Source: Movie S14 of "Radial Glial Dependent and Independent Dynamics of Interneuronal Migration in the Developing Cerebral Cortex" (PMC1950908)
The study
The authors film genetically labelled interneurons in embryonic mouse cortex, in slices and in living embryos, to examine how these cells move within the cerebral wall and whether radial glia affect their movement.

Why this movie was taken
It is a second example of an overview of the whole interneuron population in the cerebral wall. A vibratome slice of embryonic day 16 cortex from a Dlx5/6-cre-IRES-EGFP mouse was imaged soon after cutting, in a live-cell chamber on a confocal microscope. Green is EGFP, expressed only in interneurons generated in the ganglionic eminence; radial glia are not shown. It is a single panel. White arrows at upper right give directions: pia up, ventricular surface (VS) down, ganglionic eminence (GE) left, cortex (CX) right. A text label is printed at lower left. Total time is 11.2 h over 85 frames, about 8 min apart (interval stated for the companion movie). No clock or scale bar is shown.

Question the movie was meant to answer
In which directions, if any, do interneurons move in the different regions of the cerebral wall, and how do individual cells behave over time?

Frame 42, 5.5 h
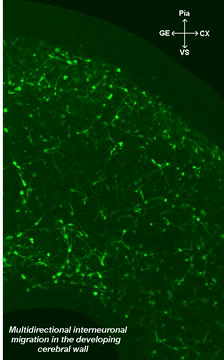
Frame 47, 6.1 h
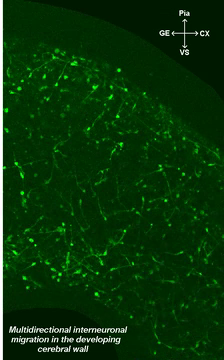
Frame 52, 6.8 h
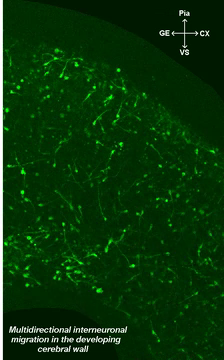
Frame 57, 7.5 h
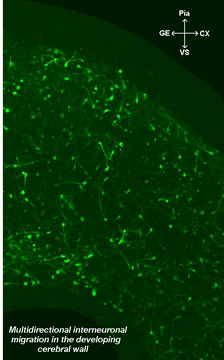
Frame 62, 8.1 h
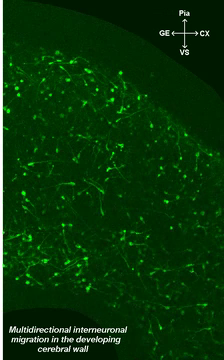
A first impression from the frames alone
Different interneurons appear to reuse one radial lane, and bodies stack along it late in the movie. Seen: around 5.1-6.1 h somata and processes line up on a ventricle-pointing line below the long-parked cell. From about 9 h to the end several bodies and processes again lie end to end on nearly the same radial line, some climbing and some descending. The notes treat these as separate cells with private headings. Inference: the cells may share a fixed substrate (radial glial fibre, fascicle or vessel) that sets the axis of movement but not its sign. This bears on the radial glia question even though glia are unlabelled. Chance alignment, or stacking of depths in projection, is possible.

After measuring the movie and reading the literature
Two interneurons pass along one radial line
In one strip of one mouse brain slice, two migrating interneurons passed down nearly the same line about four hours apart, beside parked cells lying on it, but tracked cells in this slice and one other shared such lines no more often than chance.

What guides these cells cannot be tested here: no glia or vessels are labelled and depth is not available. The test that can be run, whether paths share lines more than shuffled paths, came out at chance after filtering.

Interneurons entering the cortex move sideways and also up and down the wall. The first reader thought several cells reuse one radial lane hours apart. That is partly there. A line at x about 60-72 in the upper deep band carries bodies and processes at about 5-6 h and again after 10 h. Another aligned column, about 40 px to the left, is a different line of mostly parked cells.

Movies S19 and S20 are mirrored enlargements of this same slice. They are not repeats, but resolve the cells. In S20 one cell descends the line in frames 40-47, and a second in frames 77-85, followed by eye. That is 2 cells in 1 slice. A climber in frames 43-49 runs about a soma width aside, and no late climber was established. A parked soma holds a process on the line from frame 34 to the end, with a probable second parked cell at its foot. These make up most of the late stack in the deep band; the stack higher up is separate cells with oblique processes. Tissue there also creeps slowly towards the ventricle, which my global drift check missed.

Across all tracked cells, radial paths used at different times share a line about as often as shuffled ones: 20 vs 18.3 in S14, 10 vs 10.8 in S20, 59 vs 60.7 in the independent slice S13. Evidence the other way: before removing likely pause-and-resume cases, S14 (p=0.014) and S13 (p=0.002) were above chance, and the filter may remove true followers. Same-direction pairs stay slightly high, not significantly. Planted lanes were detected, but only before the filter.

Glial guidance is neither shown nor refuted: fibres are so dense that guided cells need not cluster. The source paper already shows the principle with glia labelled, in Movie S4, and states it in text and the Fig 8 caption. Vessels are another published candidate. Figs 3, 5, 6, 7, 8 and S1 were not opened.

I conclude that this is a small local alignment, two passages beside parked cells, with no demonstrated lane reuse beyond it. What remains new is only this one unlabelled instance. A caution: S14 and S19 are mirror images, yet both place the ganglionic eminence at left.

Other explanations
1. Shared radial glial fibre. For: Movie S4 (1 pair at one labelled strand); S3 and Fig 2B (one cell on a strand). Against: no glia labelled here; opposite-direction pairs not in excess. Dense glia could guide many cells on different fibres, so no clustering does not refute it. 0.3.
2. Homotypic guidance along the parked interneuron's process. For: the process is there before the late cell arrives and the newcomer converges onto it. Against: contact in depth unknown; 1 clear case. 0.1.
3. Vessel or axon fascicle. For: radially oriented interneurons lie beside vessels in fixed tissue. Against: neither is visible. 0.08.
4. Artefact of repeated frames, compression or tissue creep. Against: no duplicates, same cells resolved in S20. For: slow local creep moves parked bodies along the radial axis, but far too slowly for the descents. 0.02.

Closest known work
Nearest: PMC1950908 (opened; the source). Movie S4: two interneurons at one labelled strand, moving in opposite directions. Same idea with substrate seen; differs in that here two cells descend hours apart with substrate unseen. What is left as new is only this one unlabelled local instance.
PMC10538647 (opened, passages): review citing glial scaffold and vessel attachment in interneuron radial migration; the passages do not discuss repeated use of one line.
PMC5998991 (opened, passages): radially oriented interneurons beside vessels at E17.5, fixed tissue.
PMC5167520 (not opened; abstract opening in search only): thalamocortical axons and radial dispersion.

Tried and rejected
Population lane sharing: significant before exclusion in S14 and S13, gone after removing likely same-cell resumptions; not a decisive rejection, since the filter can remove real followers. Unmirrored matching of S19 to S14 gave 0.27-0.30; mirrored matched. S19/S20 as repeats: rejected, same slice. S14 low-resolution tracks in the lane mixed cells. S19 had only 28 radial segments. A check returned nothing and was rerun as a check. Global drift estimate as proof of still tissue: withdrawn.

